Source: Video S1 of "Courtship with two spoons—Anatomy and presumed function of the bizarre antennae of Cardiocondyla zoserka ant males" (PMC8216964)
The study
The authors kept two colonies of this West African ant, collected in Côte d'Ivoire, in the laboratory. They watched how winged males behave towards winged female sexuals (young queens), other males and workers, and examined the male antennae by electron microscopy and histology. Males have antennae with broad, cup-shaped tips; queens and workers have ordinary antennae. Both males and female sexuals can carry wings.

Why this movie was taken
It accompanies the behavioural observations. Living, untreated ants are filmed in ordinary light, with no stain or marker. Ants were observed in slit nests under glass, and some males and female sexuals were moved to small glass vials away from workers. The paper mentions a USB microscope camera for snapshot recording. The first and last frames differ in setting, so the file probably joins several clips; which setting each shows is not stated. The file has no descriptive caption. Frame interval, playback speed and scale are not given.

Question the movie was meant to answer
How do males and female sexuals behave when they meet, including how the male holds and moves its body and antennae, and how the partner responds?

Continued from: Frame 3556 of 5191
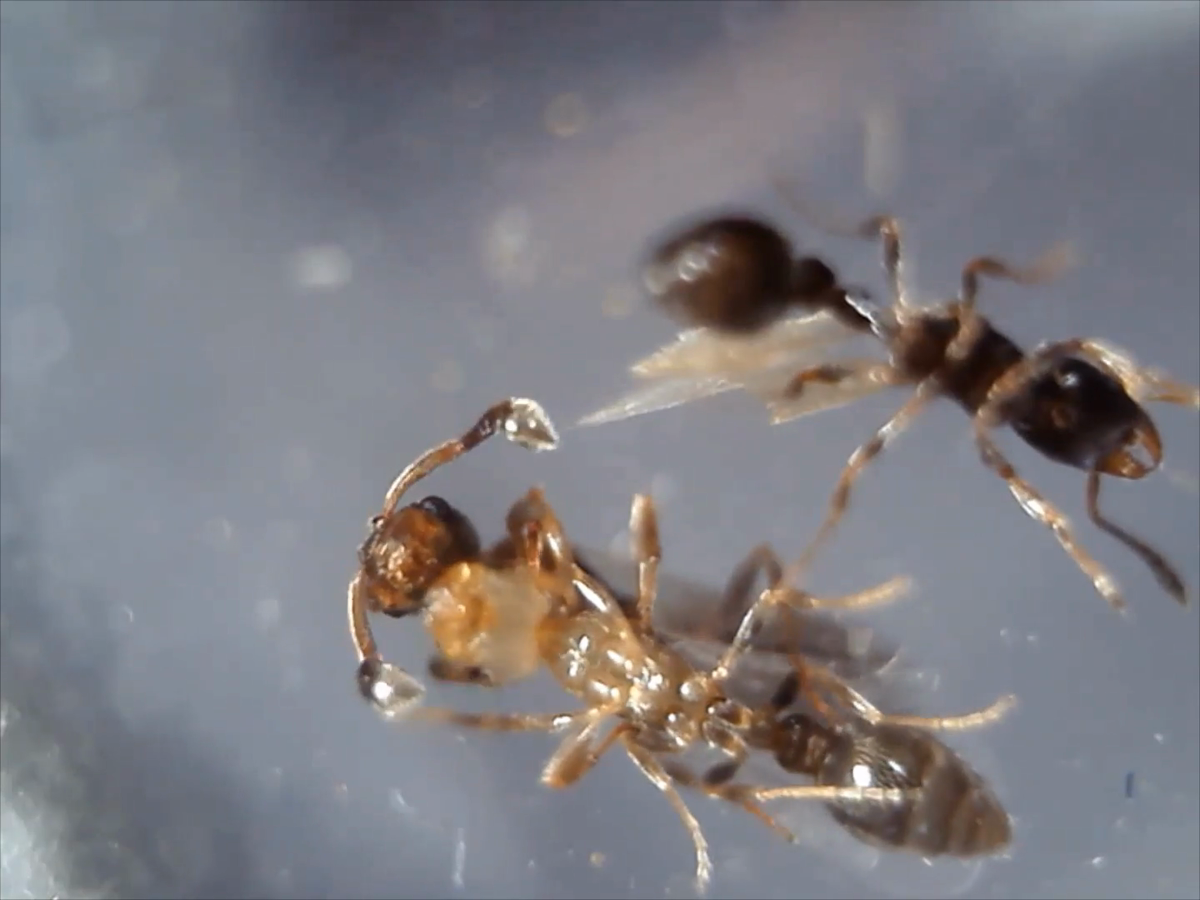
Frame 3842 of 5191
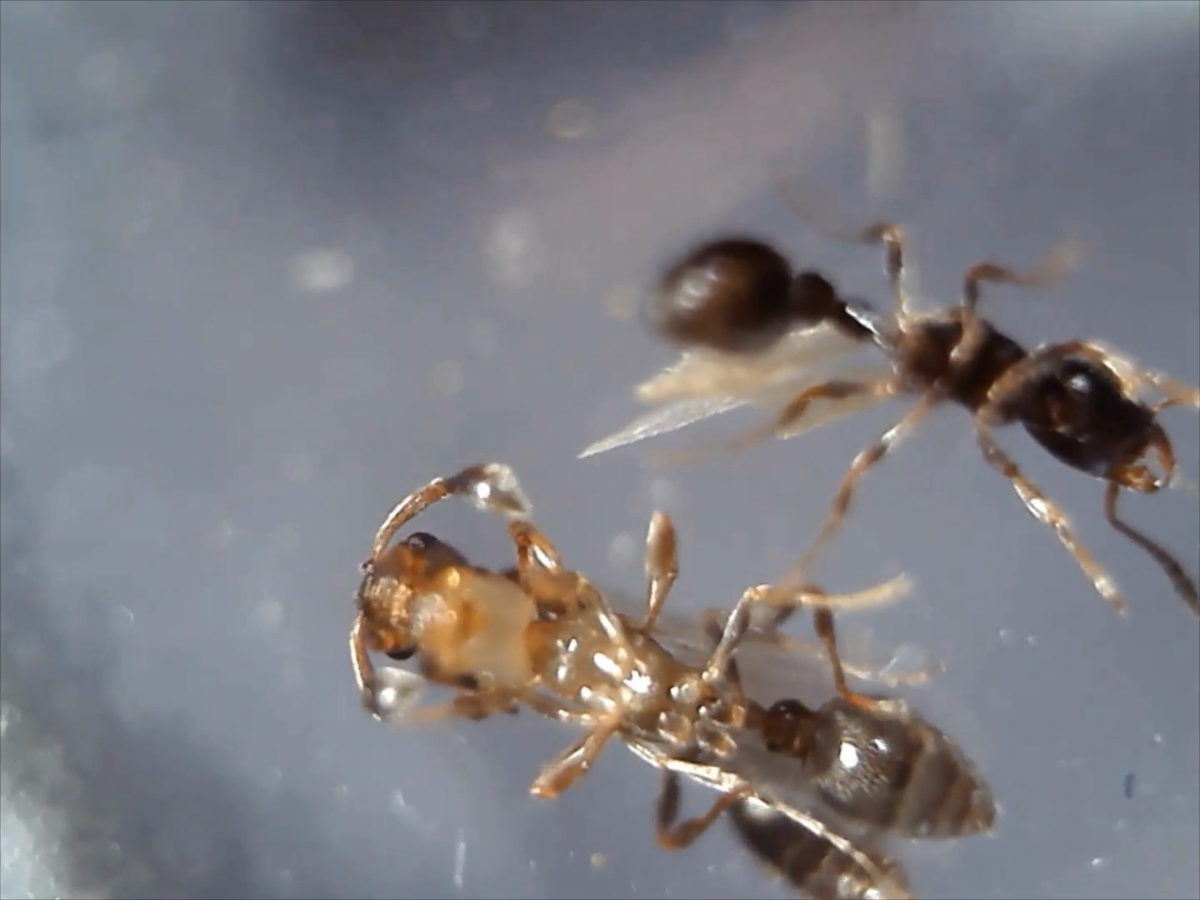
The male appears to be repositioning for another copulation attempt while continuing the antennal display. His gaster, hidden behind the young queen's until late in the interval, emerges along one side of hers, and his darker legs shift around her waist, probably for a new foothold. In the previous clip a similar sideways shift came before the inward bend and union. Here the visible part of his gaster diverges from hers, which stays straight, so I see no coupling yet.

His cups repeatedly swing out and rotate, showing first their dark backs and then their hollow faces, and finally curve in on either side of her head. This again fits repeated presenting or sampling, with no visible transfer.

She stretches one slender antenna well forward, then folds it. Her body stays nearly in place without obvious struggle, so she may be tolerating him. The neighbouring winged ant barely moves and does not interfere.

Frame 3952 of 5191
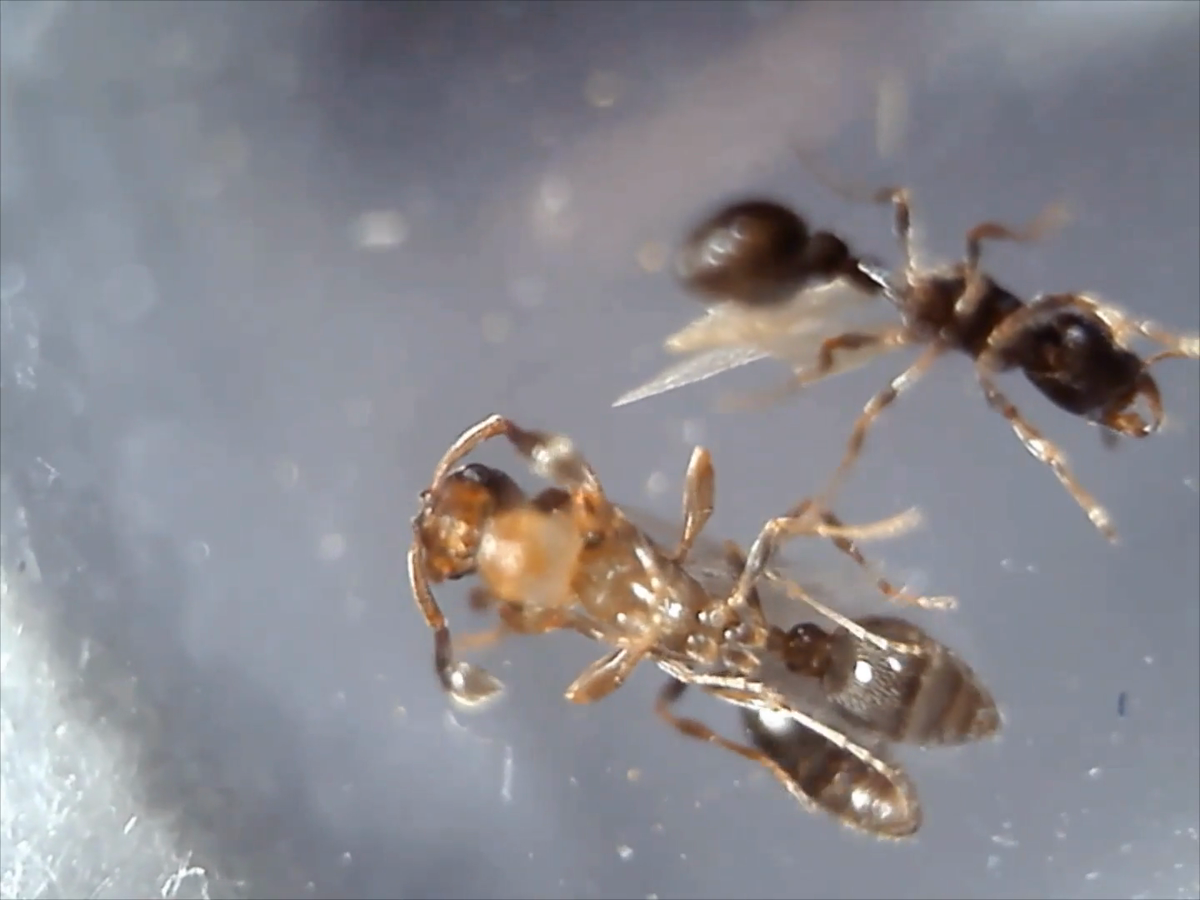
The male brings more of his gaster out alongside the young queen's and flexes it, probably feeling for a position from which to couple, but no copulation follows in this stretch. His gaster first extends, then looks shortened with its rounded end turned toward us, and finally lies straighter again, though tilt and changing focus could exaggerate the bend. Hers stays straight and the tips remain apart. A sideways shift therefore does not lead straight to union; it may be an early step in a longer search.

His head, meanwhile, tips to one side of hers. One cup stays folded in beside her head and foreleg, while the other, first tucked near her head, swings out and hangs free. This unequal use again suits touching, sampling or presenting rather than a paired grip; I see no transfer.

She neither walks off nor visibly struggles, which may mean tolerance or restraint. The neighbouring winged ant draws in an outstretched antenna but keeps its stance and does not interfere.

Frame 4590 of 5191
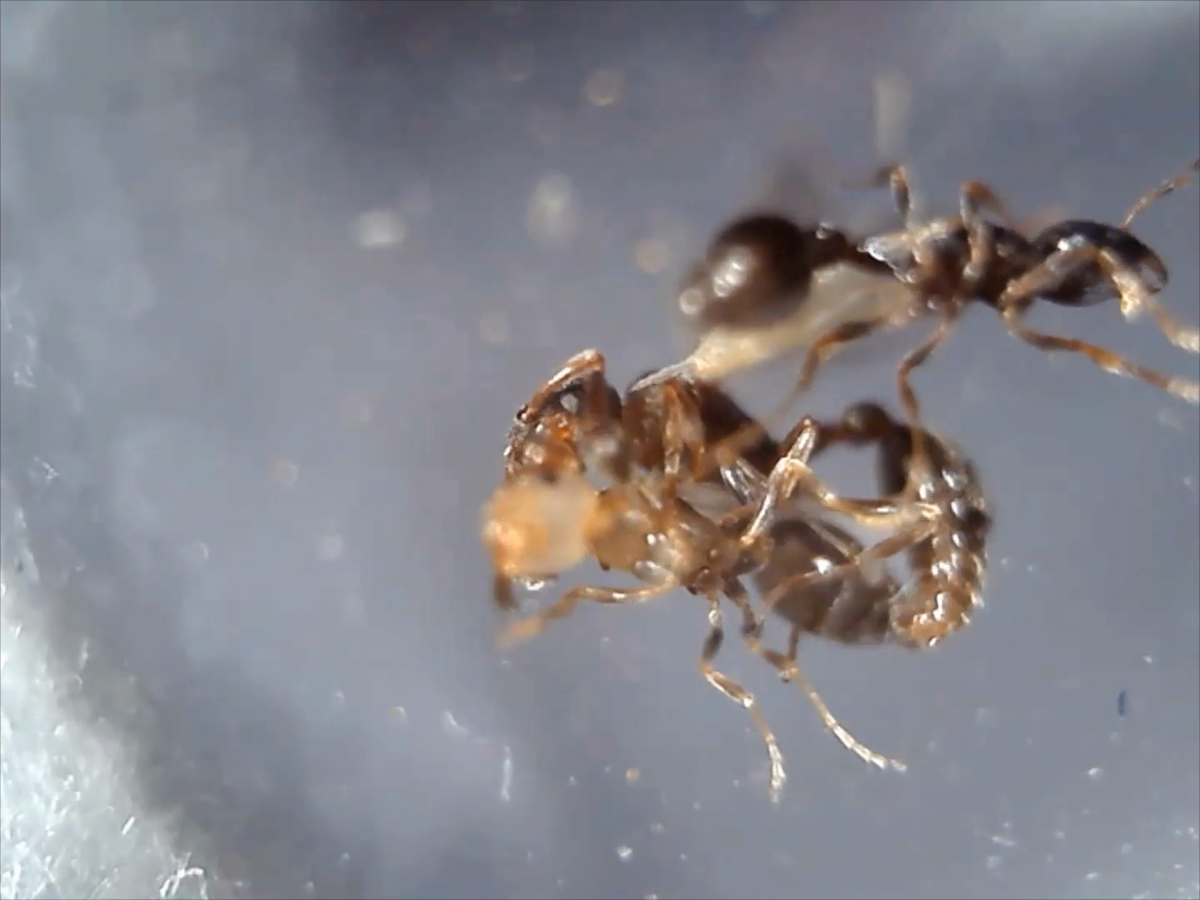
The male makes repeated copulation attempts, and at the end his gaster tip again meets the young queen's. He first curls his gaster from the side used earlier, laying its pale end, probably exposed genitalia, across the underside of hers and then sliding it back to her tip. That contact does not hold: his gaster straightens and the tips part. He then brings it out on her other side, genital end still exposed, lays it across her gaster again and finally arches it deeply around her rear until the tips meet. His outer segments look stretched apart, so he is probably lengthening and bending the abdomen to reach her. Coupling is likely, but interlocking and sperm transfer are not visible.

Her gaster bends little, as in the previous clip, so he seems to do most of the aligning. The sideways shifts and sliding contacts look like a trial-and-error search for her genital opening.

His cups move around her head before the final arch, when his head slips beside hers. She shows no obvious struggle, and the winged neighbour, now touching or overlapping the pair, does not attack.

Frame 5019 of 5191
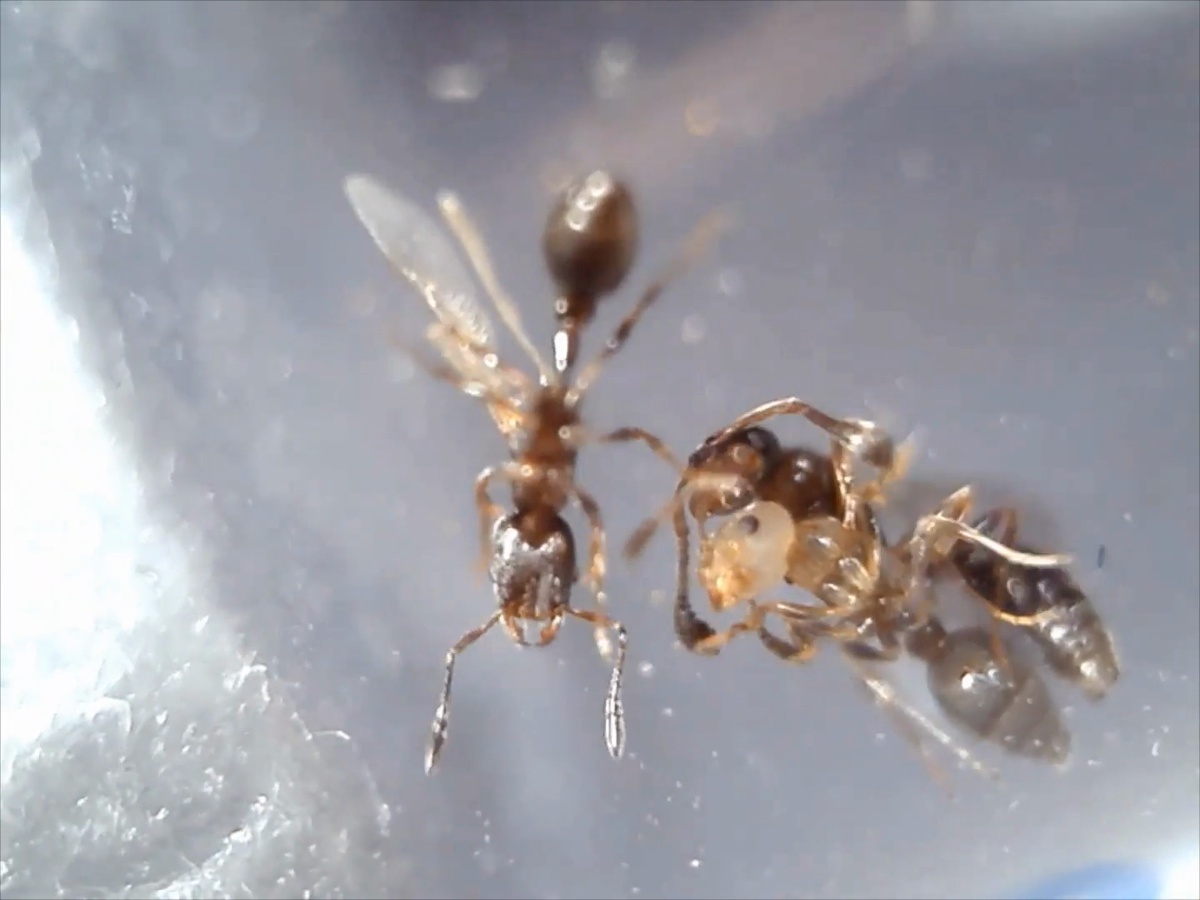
The male breaks off this genital contact and then makes yet another copulation attempt from the same mount. His deeply arched gaster first straightens beside the young queen's, tips apart. After a pause he curls it again, lays its pale, stretched end across the side of her gaster and slides it back until it meets her tip, where it stays for a while before focus is lost. By the end the two gasters lie separately once more. Her gaster again bends little. Interlocking and sperm transfer are not visible, so coupling is likely but unproven.

Between the attempts his scapes arch widely around her head, and one cup meets the end of what appears to be her slender antenna, whose tip next projects past the cup. This is the clearest sign so far that the cup may receive or stroke her antenna, which would suit scent transfer or touch signalling, although I cannot see secretion and overlap in depth remains possible. During the new attempt both antennae fold in close around her head, and they open again afterwards, so any hold is temporary.

She stays beneath him without obvious struggle. The winged neighbour reaches an antenna toward their waists and departs; it, or a similar female sexual, later passes their heads without attacking.

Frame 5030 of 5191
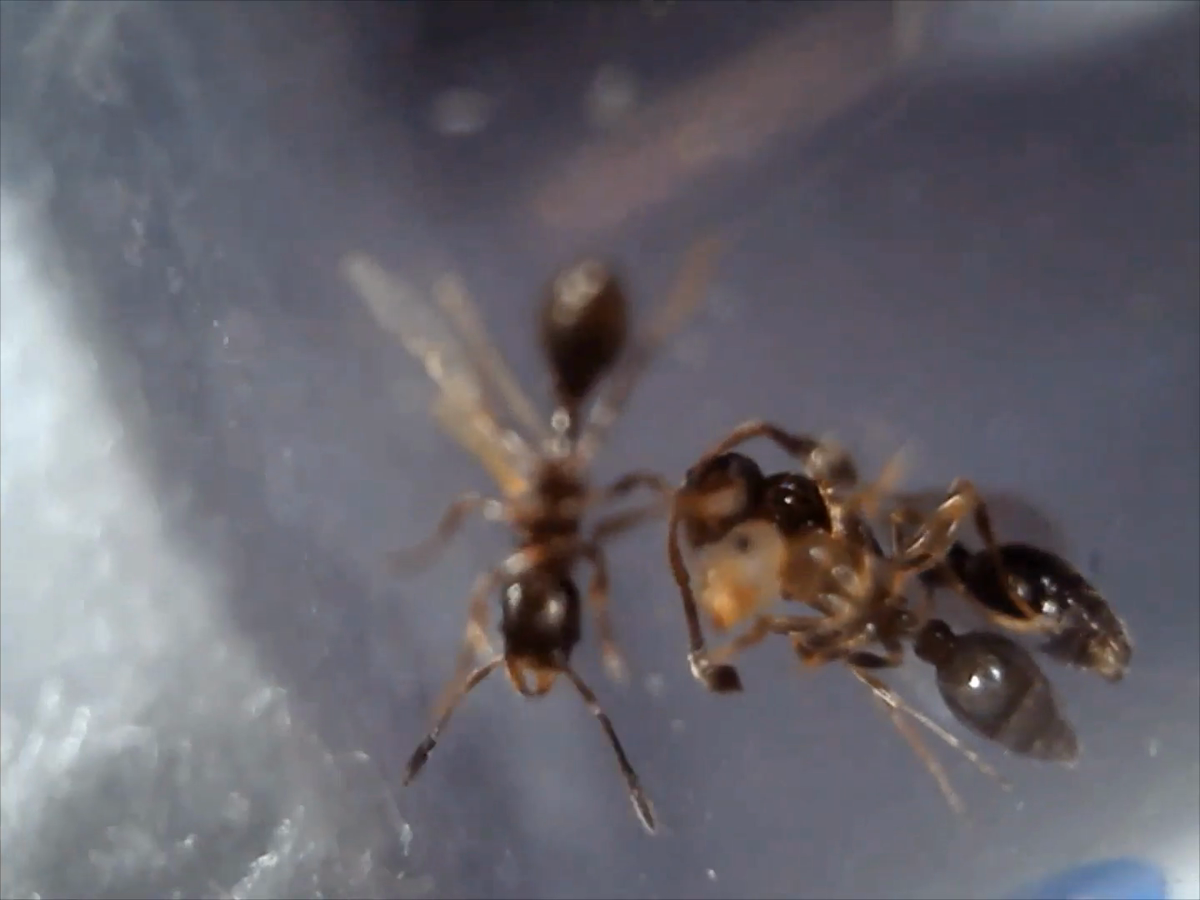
The male stays mounted after his latest copulation attempt, and the pair keeps almost the same posture while another winged ant walks past. His gaster lies straight beside the young queen's with the tips apart, so there is no renewed coupling. His head remains just behind and beside hers, and one scape still arches away to its cup on the far side.

The only clear courtship movement is in the nearer antenna: its cup swings slightly farther out past her mouth region, beside her foreleg, and turns as it goes. This fits a brief repositioning for touch or scent presentation, though I cannot confirm contact with her antenna.

The passer-by, probably a female sexual given her slender antennae, steps forward and spreads those antennae ahead. Her legs overlap the male's head, perhaps brushing it, yet he neither dismounts nor visibly attacks. That again suggests his hold tolerates incidental contact.

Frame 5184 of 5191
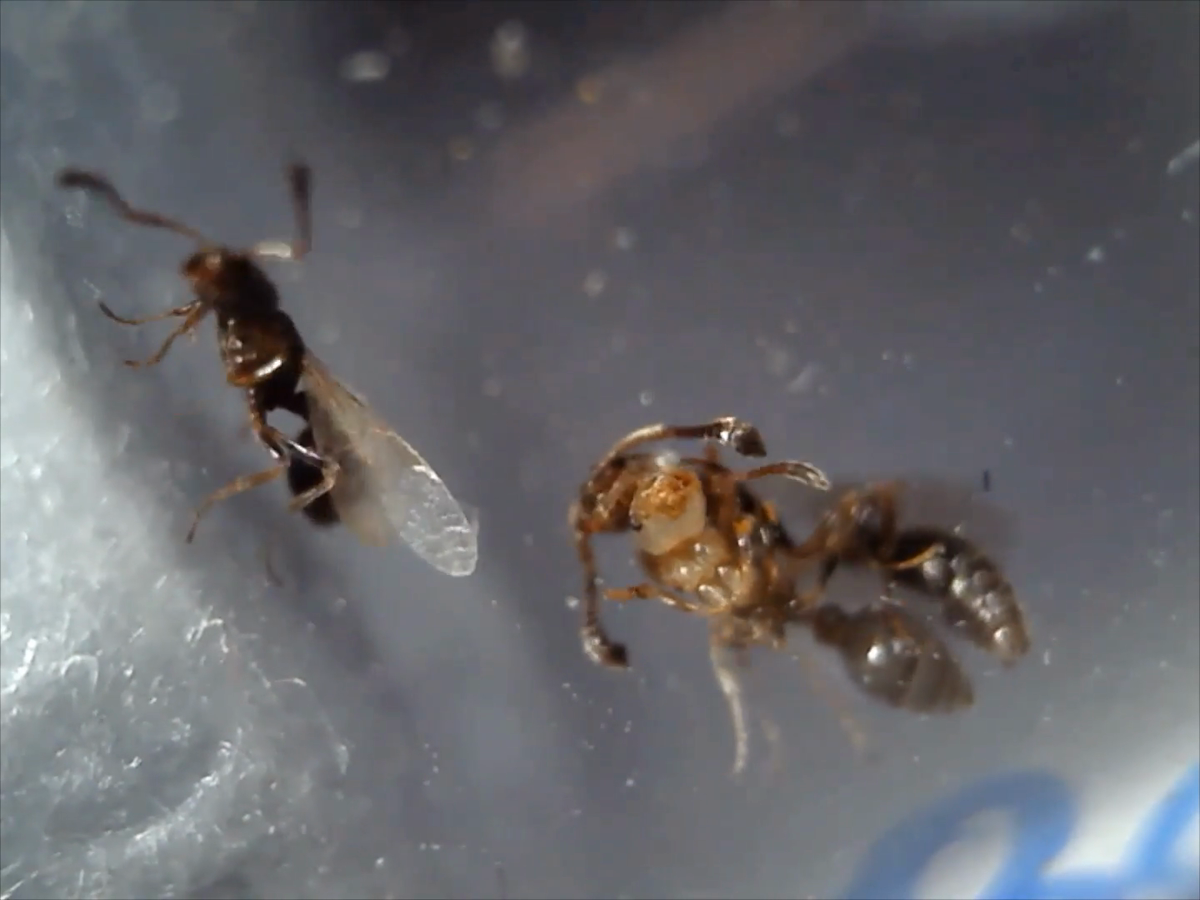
The young queen and mounted male end the recording in antennal courtship, with her antennae now lying close to his cups on both sides. Her head first turns sideways and a slender antenna reaches toward the passing ant, probably sampling it. Her face then rolls toward us as her antennae open, one across the male's scape, the other beside his lower cup. Soon one crosses her face toward the lower scape, and the other folds back and stays beside the upper cup. This supports the cups stroking, scenting or sensing her antennae, but I cannot see whether the male draws them in or she places them there, nor any secretion.

The gasters stay side by side, tips apart, so no further coupling is visible before the movie ends; whether sperm passed earlier remains unknown.

The winged visitor passes their heads, turns back and walks off without attacking, and the male stays mounted, again showing tolerance of passers-by.

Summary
Courtship here is prolonged riding: the male stays on the young queen's back, keeps his head over or beside hers, works his cup-shaped antennal tips around her head, and from that position repeatedly curls his gaster round to hers. In the first clip (to about frame 1433), titled as a copulation attempt in the nest, he stays mounted through turns, tipping, another sexual climbing over him and a worker's head-to-head approach. Seen from the side (about 1207–1333), he exposes what are probably his genitalia and curls his gaster to the end of hers; joining cannot be confirmed.

In the second clip (about 1532–3446), titled as a vial separated from nestmates, he rides for a long time, then curls his gaster across the underside of hers and slides its pale end to her tip, where it stays for about 70 frames (about 2566–2638). He stays mounted and resumes antennal courtship.

In the third clip (about 3547–5184), same title, he displays his cups, shifts his gaster to either side of hers and reaches her tip three times (about 4267–4339, 4555–4609 and 4888–4951), parting each time; courtship then continues. Genital interlocking and sperm transfer are never visible, and whether the same individuals recur is unknown. Winged, slender-antennaed neighbours, probably other female sexuals, pass or stand by in both vial clips without attacking.

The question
Partly answered. The male holds himself along the female's back, probably with his legs, since his mandibles look free at times (1048–1433, 2808–3336). His cups swing, rotate and curl independently around her head (3446, 3556, 3842), passing along or meeting her antennae (3446, 4590–5019, 5184). This suits stroking, scenting or sensing better than a fixed clamp. He searches with his gaster: in the vial clips its end lands along her gaster and then slides back to her tip.

She mostly stays in place or pivots, keeps moving her antennae, and does not obviously struggle; tolerance and restraint cannot be separated. First approach, mounting, dismounting, secretion and insemination are not shown.

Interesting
1. Riding outlasts genital contact (2647–3446, 4618–4843, 5019–5184), whereas males of C. obscurior are reported to leave their mates immediately after copulation (PMC2434203). Either these contacts were incomplete and he stays on to retry, or he guards her. The persistence and retrying are clear; their function is uncertain. In C. obscurior, sperm number did not track copulation duration (PMC1939986), so brief contact alone does not rule out transfer. Interrupt pairs after the first contact, check her spermatheca for sperm, and compare remating with and without rivals.

2. The ridden queens look paler in head and thorax than the winged, slender-antennaed neighbours (1532–2503, 3842, 5184), and the nest queen's head is also pale beside a dark-headed winged climber (901–973). Males may choose newly emerged females whose cuticle is still darkening. Confidence is low: lighting, natural variation and the neighbours' uncertain sex could mislead. Offer males females of known age and compare mounting and cuticular hydrocarbons.

3. The male does nearly all the visible aligning: in every attempt his gaster stretches and curls while hers keeps almost the same outline. She may still control access by opening or closing her genital tip, which is too small to see here, and contacts may end because he fails to engage or because she refuses. The male's part is fairly certain, her part unknown. Film genital contact from the side at high magnification, and fix pairs mid-contact to see whether her opening is presented before he grips.

